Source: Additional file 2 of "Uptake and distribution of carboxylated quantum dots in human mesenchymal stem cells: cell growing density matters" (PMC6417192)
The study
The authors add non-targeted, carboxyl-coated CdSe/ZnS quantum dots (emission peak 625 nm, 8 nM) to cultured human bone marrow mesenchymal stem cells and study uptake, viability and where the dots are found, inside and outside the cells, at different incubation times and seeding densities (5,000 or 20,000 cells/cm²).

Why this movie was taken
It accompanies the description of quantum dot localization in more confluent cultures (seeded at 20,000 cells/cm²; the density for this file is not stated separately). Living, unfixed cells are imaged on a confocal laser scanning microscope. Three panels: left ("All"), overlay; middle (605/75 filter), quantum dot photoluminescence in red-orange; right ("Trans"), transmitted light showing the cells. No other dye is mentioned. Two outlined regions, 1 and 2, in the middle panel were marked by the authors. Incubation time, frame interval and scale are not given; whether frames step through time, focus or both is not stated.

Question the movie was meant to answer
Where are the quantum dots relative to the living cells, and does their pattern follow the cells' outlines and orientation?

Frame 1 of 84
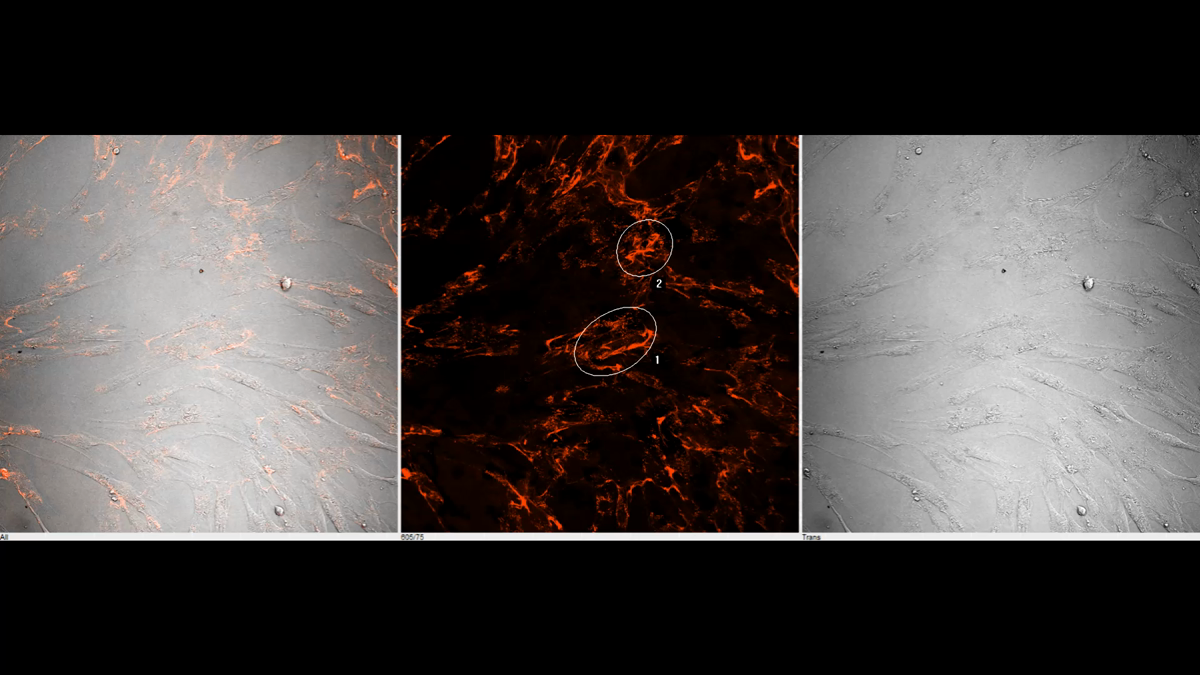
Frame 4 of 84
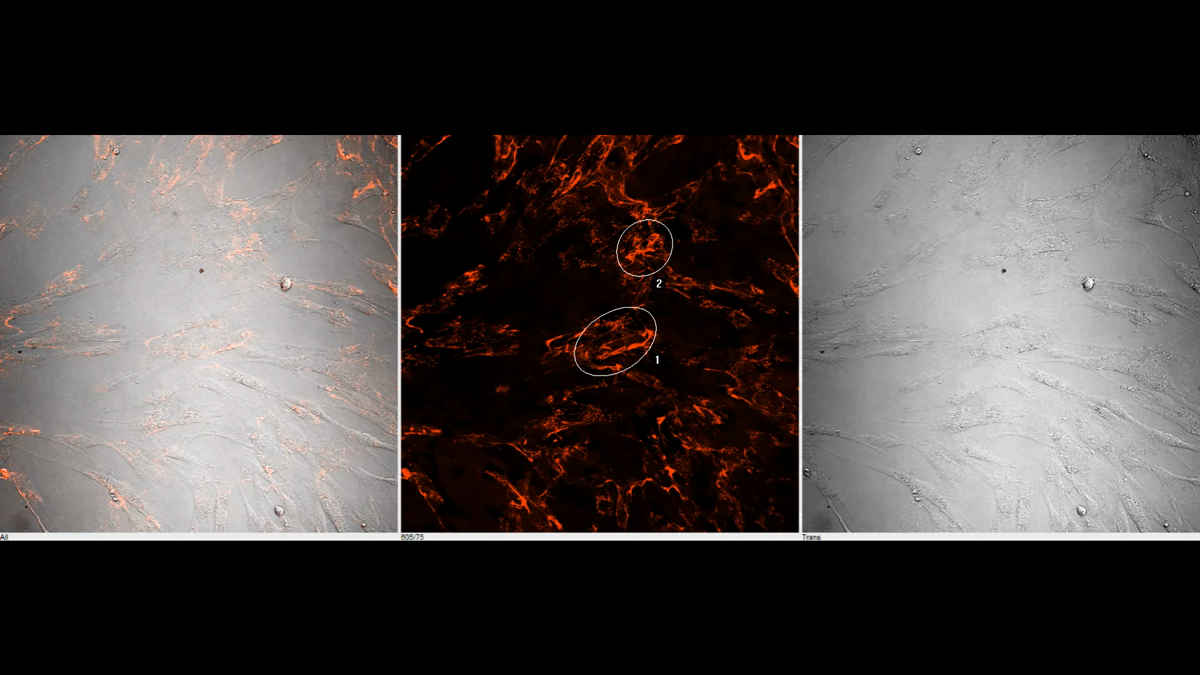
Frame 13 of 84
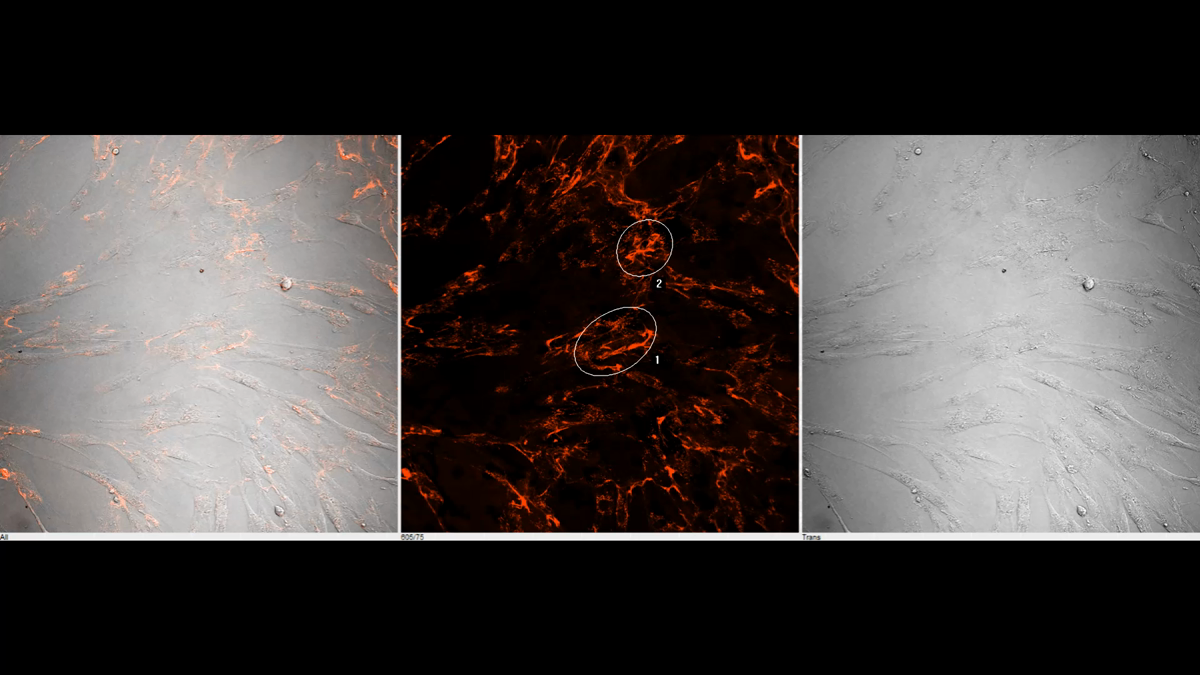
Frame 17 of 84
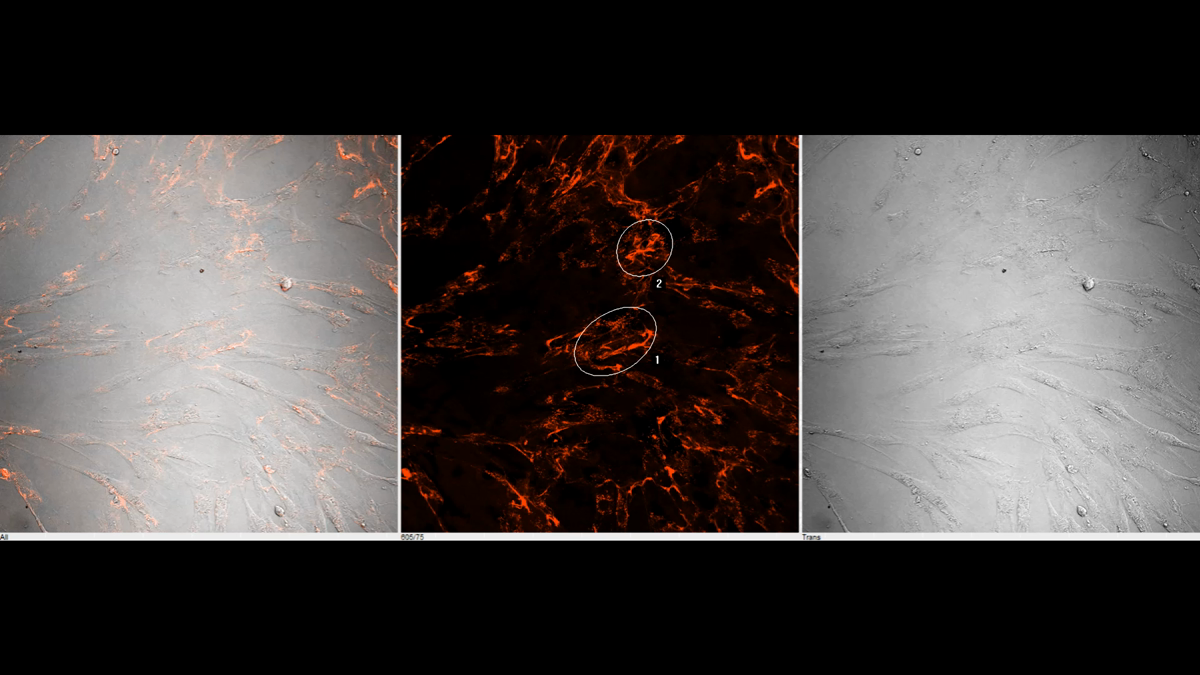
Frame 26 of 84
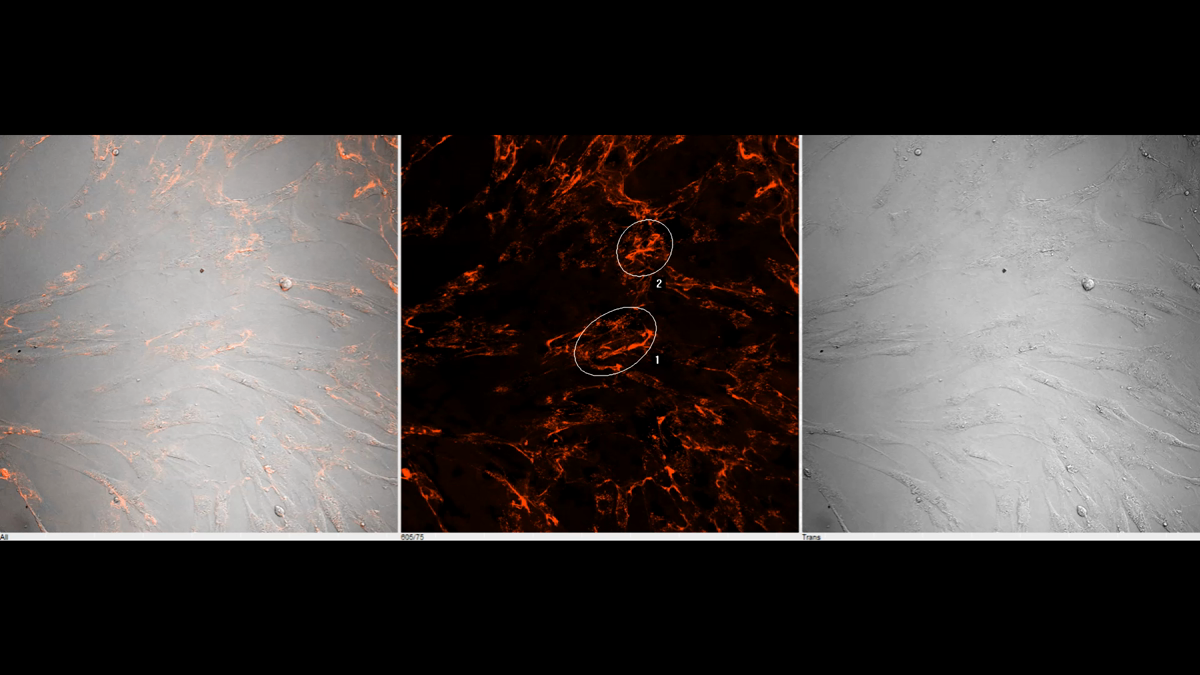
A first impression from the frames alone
Dots form a continuous, branching, fibre-like network rather than mainly vesicle-like points. Seen: much of the signal is long strands that branch and join, run along elongated cells, and keep their topology through all scans. The open spaces between cells hold few dots. Known: non-targeted carboxylated dots are expected mainly in endocytic vesicles, which look punctate and perinuclear. Known: crowded mesenchymal stem cells deposit aligned fibronectin and collagen fibrils. Inference: part of the dots may decorate pericellular matrix, perhaps through adsorbed serum proteins, so they would act as an unplanned live matrix label and intracellular dose would be overestimated. Membrane ridges, cell edges or vesicles lined up along the cytoskeleton remain possible.

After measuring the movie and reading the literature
Quantum dots decorate fibres around crowded stem cells
In one crowded human stem cell culture many quantum dots line branching strands on and around the cells as well as sitting in vesicle-like spots, which the source paper itself already reports as labelling of the extracellular matrix.

No matrix stain, membrane dye or cell removal exists for this movie, so the identity of its strands cannot be tested here; it is borrowed from the paper's other cultures.

Mesenchymal stem cells take dots into vesicles, so spots near the nucleus are expected. The first reader saw branching strands instead and guessed that dots coat the matrix the cells lay down.

Strands are there. In this one field, 2 of 3 strand areas that I measured are more directional than all 3 dot patches (0.59 and 0.55 against 0.29-0.40). Region 2 is not (0.32), although the eye sees fibres. The same measure finds 2 of 3 obvious strands in the trypsin movie. All 3 strand areas keep their pattern better from first to last frame (0.68-0.82 against 0.35-0.62), but one dot patch comes close. Drift and saturation are negligible. Strands follow neighbouring cells and avoid gaps.

Two words go too far. The network is not continuous: its largest piece holds 15% of the bright area, then 5%. Long branching pieces prove nothing, because random dots at the same density link as far in number and nearly in length. Vesicle-like spots are plentiful as well.

Among the other movies, 2 of 3 show strands: File 1 at 24 h and File 3 at 6 h. File 4 at 24 h shows mainly perinuclear spots and clumps. The trypsin movie is no clean removal test: cells stay mostly attached, two strands hold about half their pixels and one shifts away.

The core reading is supported, but it is the paper's headline. The legend of this very file says regions 1 and 2 mark stained matrix. The authors show strands in 4 of 4 dense panels and overlap with fibronectin and CD44, and they propose the dots as a live matrix dye. Earlier work shows these cells building fibronectin fibrils within a day, which makes the substrate plausible.

Against a full matrix stain, much fibronectin in Fig. 4c carries no visible dots, and short streaks also appear at low density. Lifetimes on membrane and matrix are close (17.8 and 17.1 ns), so some strands may be cell processes. What binds the dots, and whether intracellular dose is overestimated, are untested.

Little is left beyond the paper: strands follow cells in this field, whereas the text says they do not. The uptake assay's density also differs between Results and Methods. Neither makes a new finding.

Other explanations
1. Filopodia-like processes, retraction fibres or cell edges: about 20% as the main source, and probably a share in any case. For: strands follow cells; in the trypsin movie strands bridge cells and one shifts; the authors also name such processes; membrane and matrix lifetimes are close. Against: overlap with fibronectin.

2. Vesicles lined up along the cytoskeleton: about 5% as main source. For: crowded dots chain by chance; region 2 scores like dots. Against: coherence 0.55-0.59 in 2 of 3 strand areas; in Fig. 4a actin fibres are largely not red.

3. Aggregates or debris: under 5%. For: clumps in Files 1 and 3. Against: 12-17 nm stock particles, nearly clean gaps, three rinses.

4. Imaging artefact (drift, saturation, repeats): excluded as cause of the shape.

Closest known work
PMC6417192 (opened): same movie, same conclusion. Left as new: essentially nothing, apart from the one-field orientation measurement.

PMC3741624 (opened by keyword): human mesenchymal stem cells assemble plasma fibronectin from medium into fibrils within 24 h at 3,000 cells/cm2; a plausible substrate, no dots.

PMC5480321 (opened by keyword): carboxyl dots in skin stem cells, uptake reduced by a clathrin inhibitor in serum; passages returned do not describe matrix strands.

PMC5815277 (opened by keyword): dot-loaded stem cells in co-culture; passages returned do not describe matrix labelling.

PMC2186355 (not opened): early dot labelling of mesenchymal stem cells.

Six searches showed no independent earlier report in the listed titles and openings.

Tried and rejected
Component length and branching as proof of fibres: rejected, random density-matched dots chain as far. Preserved whole-field topology: rejected, components fragment and bright area falls. Trypsin movie as a cell-removal test: not decisive; cells stay largely attached, and of three strands two keep 49% and 59% of their pixels and one 5%, against 28% and 2% in granular cells. Stability contrast: not clean, since one dot patch (0.62) nears the strand areas (0.68-0.82). Coherence: misses region 2 and one thin strand. Checks returned pictures but no printed numbers; the measurements of a check were rerun as a check.

